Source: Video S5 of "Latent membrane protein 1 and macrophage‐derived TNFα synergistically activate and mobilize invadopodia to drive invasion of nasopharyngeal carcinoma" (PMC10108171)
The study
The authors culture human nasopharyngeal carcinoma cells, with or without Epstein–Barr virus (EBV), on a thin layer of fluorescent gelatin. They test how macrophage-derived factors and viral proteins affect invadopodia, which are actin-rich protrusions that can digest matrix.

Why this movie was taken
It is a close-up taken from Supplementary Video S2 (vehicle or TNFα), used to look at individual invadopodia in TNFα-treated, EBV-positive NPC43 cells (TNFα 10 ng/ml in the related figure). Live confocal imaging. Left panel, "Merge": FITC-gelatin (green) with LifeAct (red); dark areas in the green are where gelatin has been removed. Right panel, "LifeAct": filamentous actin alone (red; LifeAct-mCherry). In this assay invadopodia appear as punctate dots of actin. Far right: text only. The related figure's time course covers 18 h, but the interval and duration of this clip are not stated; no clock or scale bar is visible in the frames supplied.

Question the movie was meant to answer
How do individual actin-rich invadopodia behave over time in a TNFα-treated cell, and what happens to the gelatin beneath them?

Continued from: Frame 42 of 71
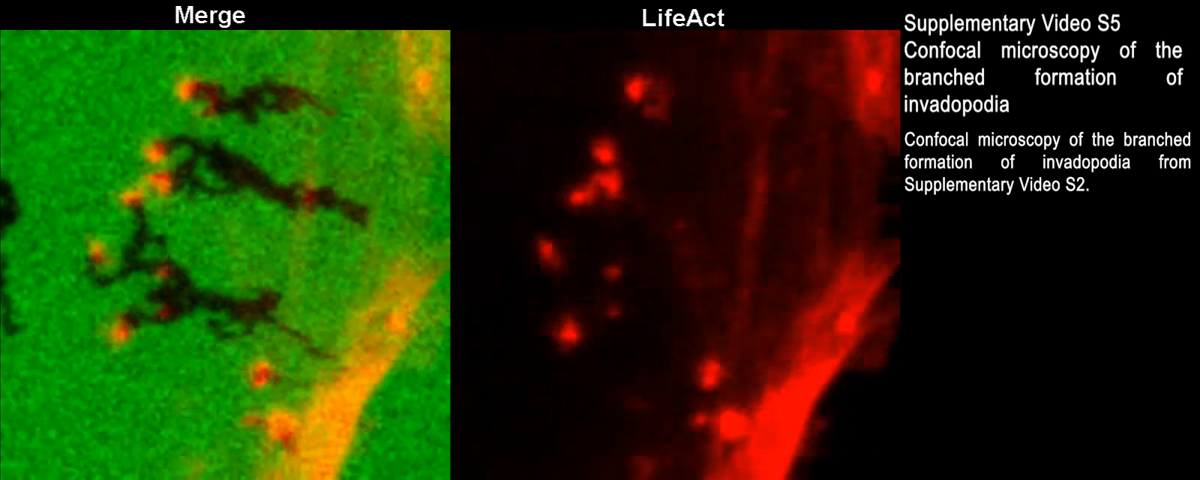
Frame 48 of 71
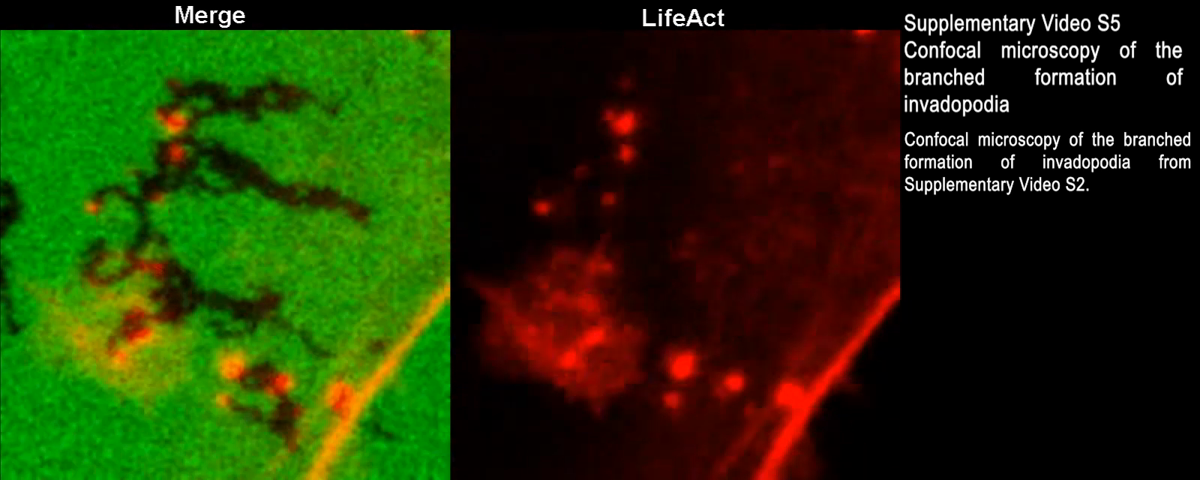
The digested tracks of the three older invadopodium lineages now join into one network. The middle group's lower core moves onto the end of the lower family's track, linking the two by frame 44. The uppermost invadopodium turns toward the middle group, branches into a cluster at frame 45 and compacts again, and its track meets theirs by frame 46. The lower-lineage core that touched the middle pair moves away again, so the matrix losses merge without lasting fusion of actin cores.

The lower family loses much of its actin, then is overtaken by a broad actin burst. Its leftmost core traces a tight curve and fades by frame 45, leaving a hooked track, while a core over digested gelatin re-brightens. That weakens my guess that contact with intact matrix sustains assembly. By frame 48 a spiky LifeAct meshwork surrounds the remaining cores, far faster and wider than earlier branching. It could be a ventral actin wave or a lamella-like sheet; gelatin beneath it mostly still fluoresces, so actin alone does not mean digestion.

Near the cable, the newer invadopodia move inward, multiply and deepen their holes. Another actin focus brightens at the cable's inner face as the margin retracts into a thin, straight bundle.

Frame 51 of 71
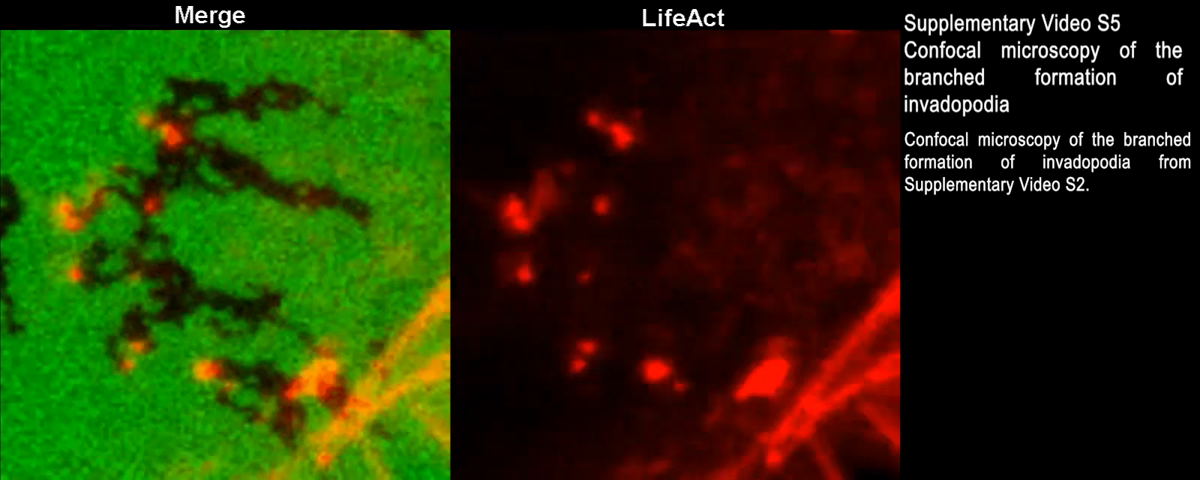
The broad actin burst around the lower invadopodia disassembles almost completely within one frame, while compact cores remain. The gelatin it covered still fluoresces except along the narrow tracks, so this was probably a brief ventral actin wave that did not digest matrix; digestion stays tied to the persistent cores. One core reappears by frame 49 at the end of the hooked track, where an earlier core had faded, suggesting that actin can reassemble at an old site.

Farther inward, another core swells from frame 49 and becomes lobed by frame 51, with a transient-looking actin tail behind it, probably renewed branched nucleation at its leading side. The upper pair becomes one two-lobed cluster.

At the margin, the cable-associated focus enlarges, separates from the cable at frame 50, then forms a single elongated body reaching its neighbour's position. They probably coalesced, although loss of the neighbour is possible. Meanwhile the straight cable splays into radial bundles as a lamella spreads outward again.

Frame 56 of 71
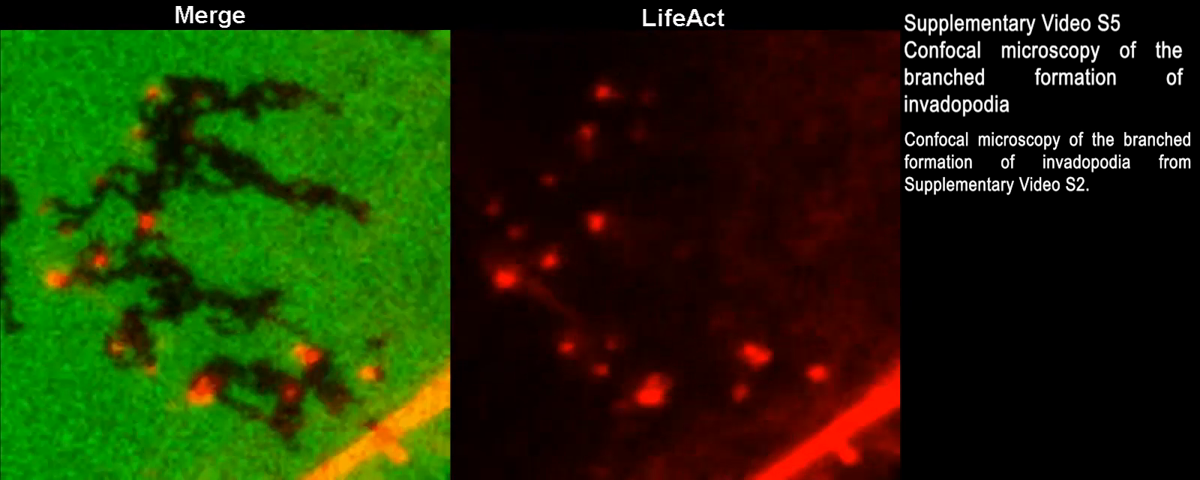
The invadopodia go through a second broad actin burst and emerge as a more scattered set of small cores. At frame 52, LifeAct-positive meshwork spreads around the innermost cluster, and spiky actin surrounds a core lower in the group. By frame 54, the next separate image, both have collapsed to discrete dots, so the full burst is caught in one image only. The gelatin it covered still fluoresces outside narrow tracks, strengthening the view that these recurrent bursts, probably Arp2/3-driven ventral waves, are not themselves strongly degradative. In breast cancer cells, fast ventral actin rosettes likewise digest matrix poorly compared with long-lived invadopodia [PMC4370635]. Dispersal may reflect actin surviving only at scattered nucleation sites. The uppermost cluster also separates into dots, and one inner core briefly links to its neighbour at frame 55.

Near the cable, the elongated invadopodium rounds up, sheds a satellite and shrinks, while a new candidate focus appears by frame 55. Dark tracks now loop between this group's cores.

The lamella retracts at frame 54 and its radial bundles give way to one thickening cable, probably contractile. The first burst met a retracted margin and this one a spread margin, so margin state does not simply set burst timing.

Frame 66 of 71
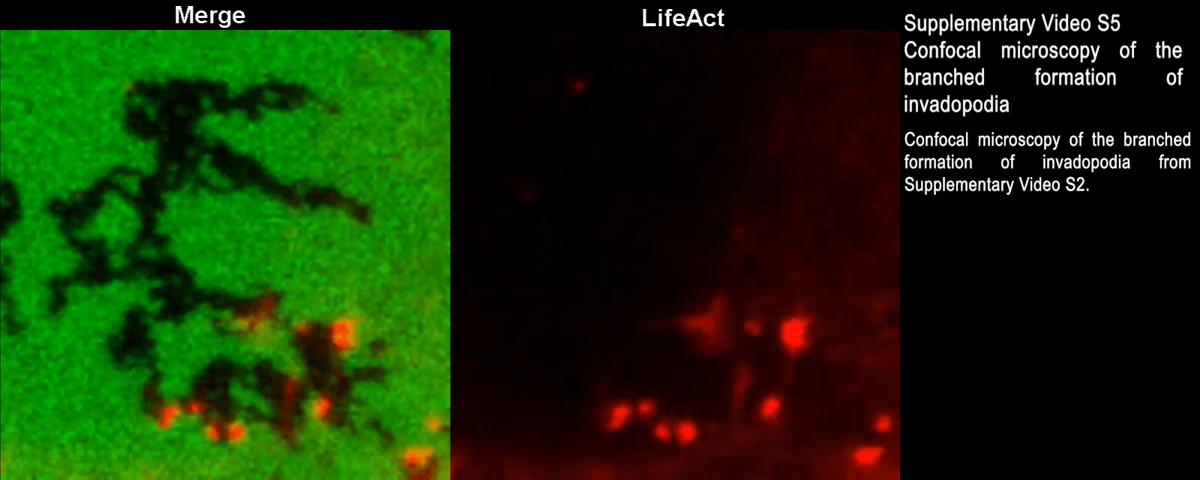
The cell now loses its inner invadopodia while those nearer the margin keep remodelling. The inner cores enlarge and multiply up to frame 60, and their tracks close into a ring around an island of intact gelatin. Most then fade over frames 61–63. The uppermost pair flares again at frame 62, and only faint specks remain by frame 66. Their tracks persist but extend much less than those of the lower cores, consistent with continued digestion needing a live actin core. Lower cores stay bright, so bleaching is unlikely. However, the diffuse LifeAct around the inner cores also falls almost to the level of vacated matrix, so the cell probably thins or lifts from the imaged plane here; whether that ends core nucleation or only hides the cores is open.

Lower down, spiky actin flares around one core at frames 61–62 and is gone by frame 63, leaving compact dots that reach four in a row. The cable-side cluster arches, bends, then compacts beside a satellite as a diffuse actin patch appears over an older track. It shifts slightly outward, so inward travel is not fixed.

The cable weakens at frame 61, dissolves into a broad, weak band at frame 62 and is gone from view by frame 63, with the cell spread beyond it; bright foci appear near where it lay.

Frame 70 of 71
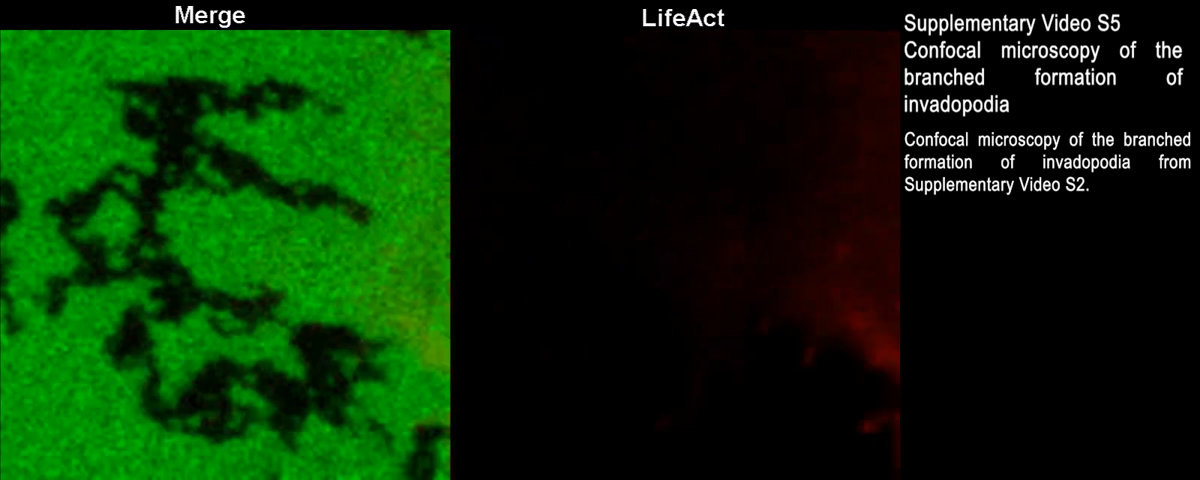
The cell withdraws its lower flank from this matrix, taking down its last invadopodia as the edge passes and leaving the digestion pattern behind. At frame 67 the row of four cores flares into a spiky actin burst while a concave margin enters nearby. By frame 68 the edge has reached this group, drawn out into spikes that are probably retraction fibres. It then sweeps on quickly: compact cores ahead of it stay bright at frame 69, some right beside the edge, but are gone by frame 70, when only weak actin remains on the outer side. This looks like contraction with loss of adhesion, ending core assembly by detachment, unlike the inner cores, which faded earlier with no visible edge crossing them. Farther in, LifeAct is now barely above that of bare matrix, so whether a thin part of the cell still covers the older tracks cannot be told here.

The branched tracks persist without visible refilling, while gelatin beneath the flare stays largely intact. A dark patch where the far marginal focus had been suggests that it, too, was degradative.

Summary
Invadopodia combine a dynamic actin core with local matrix digestion, probably through Arp2/3-built actin and proteases such as MT1-MMP; neither is labelled. At frame 1 this TNFα-treated, EBV-positive cell has marginal cables and stress fibres over gelatin that is still continuous here. Compact actin foci form behind the margin by frames 2–6, and small holes appear beside them at frames 8–9. The cores then travel, mostly inward, leaving lasting tracks of lost gelatin (frames 13–25). They branch, compact again and branch anew; the lower one separates into two cores by frame 31, rejoins by a bridge at frame 34 and becomes five cores by frame 38, as its track gains arms. The three older tracks join into one network by frames 44–46. Broad actin bursts at frames 48 and 52 vanish by the next image, leaving compact cores. New invadopodia form near the cable by frame 38 and degrade gelatin by frames 40–42. Most inner cores fade by frame 63 and the rest are gone by frame 70, after the margin sweeps past. The cell leaves a branched digestion pattern behind. The clip carries no clock, but it matches just over a quarter of the 18 h Video S2; if that video is evenly spaced, the clip lasts about 5 h at roughly 5 min per separate image (every sixth frame is a repeat).

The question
Partly answered. Individual invadopodia are mobile, persistent structures that repeatedly branch, split, converge and disassemble (frames 20, 31, 34, 38, 42), while the margin spreads and retracts. Actin foci precede visible gelatin loss (frames 6 to 8–9, 15 to 20–22, and 38 to 40–42). The gelatin then disappears along each core's path (frames 25, 33, 48), so the tracks record branching and travel, and they remain at frame 70. Tracks extend little once cores fade (frames 63–70), while those of surviving cores keep growing. Proteolysis is the likely cause, but no protease was marked or inhibited, so displacement could contribute. In Video S2 a vehicle-treated, EBV-positive cell keeps its gelatin intact throughout, which fits induction by TNFα, but that is one cell per condition; the effect of EBV is not tested here.

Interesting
First, broad actin bursts flare around cores and collapse within one or two images, probably 5–10 min, leaving most gelatin beneath them intact (frames 48–54, again at 61–63 and 67). They may be ventral actin waves that reseed cores without digesting; in breast cancer cells, short-lived ventral actin rosettes also digest poorly beside long-lived invadopodia [PMC4370635]. I am confident of the bursts, less of their role. Faster TIRF imaging of Arp2/3 and MT1-MMP, with CK-666, would test this.

Second, cores mostly lead their tracks into intact gelatin, and keep moving inward whether the margin spreads or retracts (frames 25–33); later some curve, turn or drift outward. They may steer by local actin assembly, perhaps guided by matrix. Confidence is moderate, since the similar shifts of neighbouring cores at frames 25–31 suggest that cytoskeletal flow contributes. Speckle imaging of actin, patterned or crosslinked gelatin, and protease inhibition would separate these.

Third, invadopodia are lost in two ways: inner cores fade with no edge crossing them (frames 61–66), whereas the last ones vanish as the edge withdraws (frames 68–70). Local shutdown and detachment may be separate routes. Confidence is low to moderate, because diffuse LifeAct around the inner cores falls at the same time, so the cell may thin or lift there. A membrane marker, cortactin and interference reflection imaging would distinguish them.

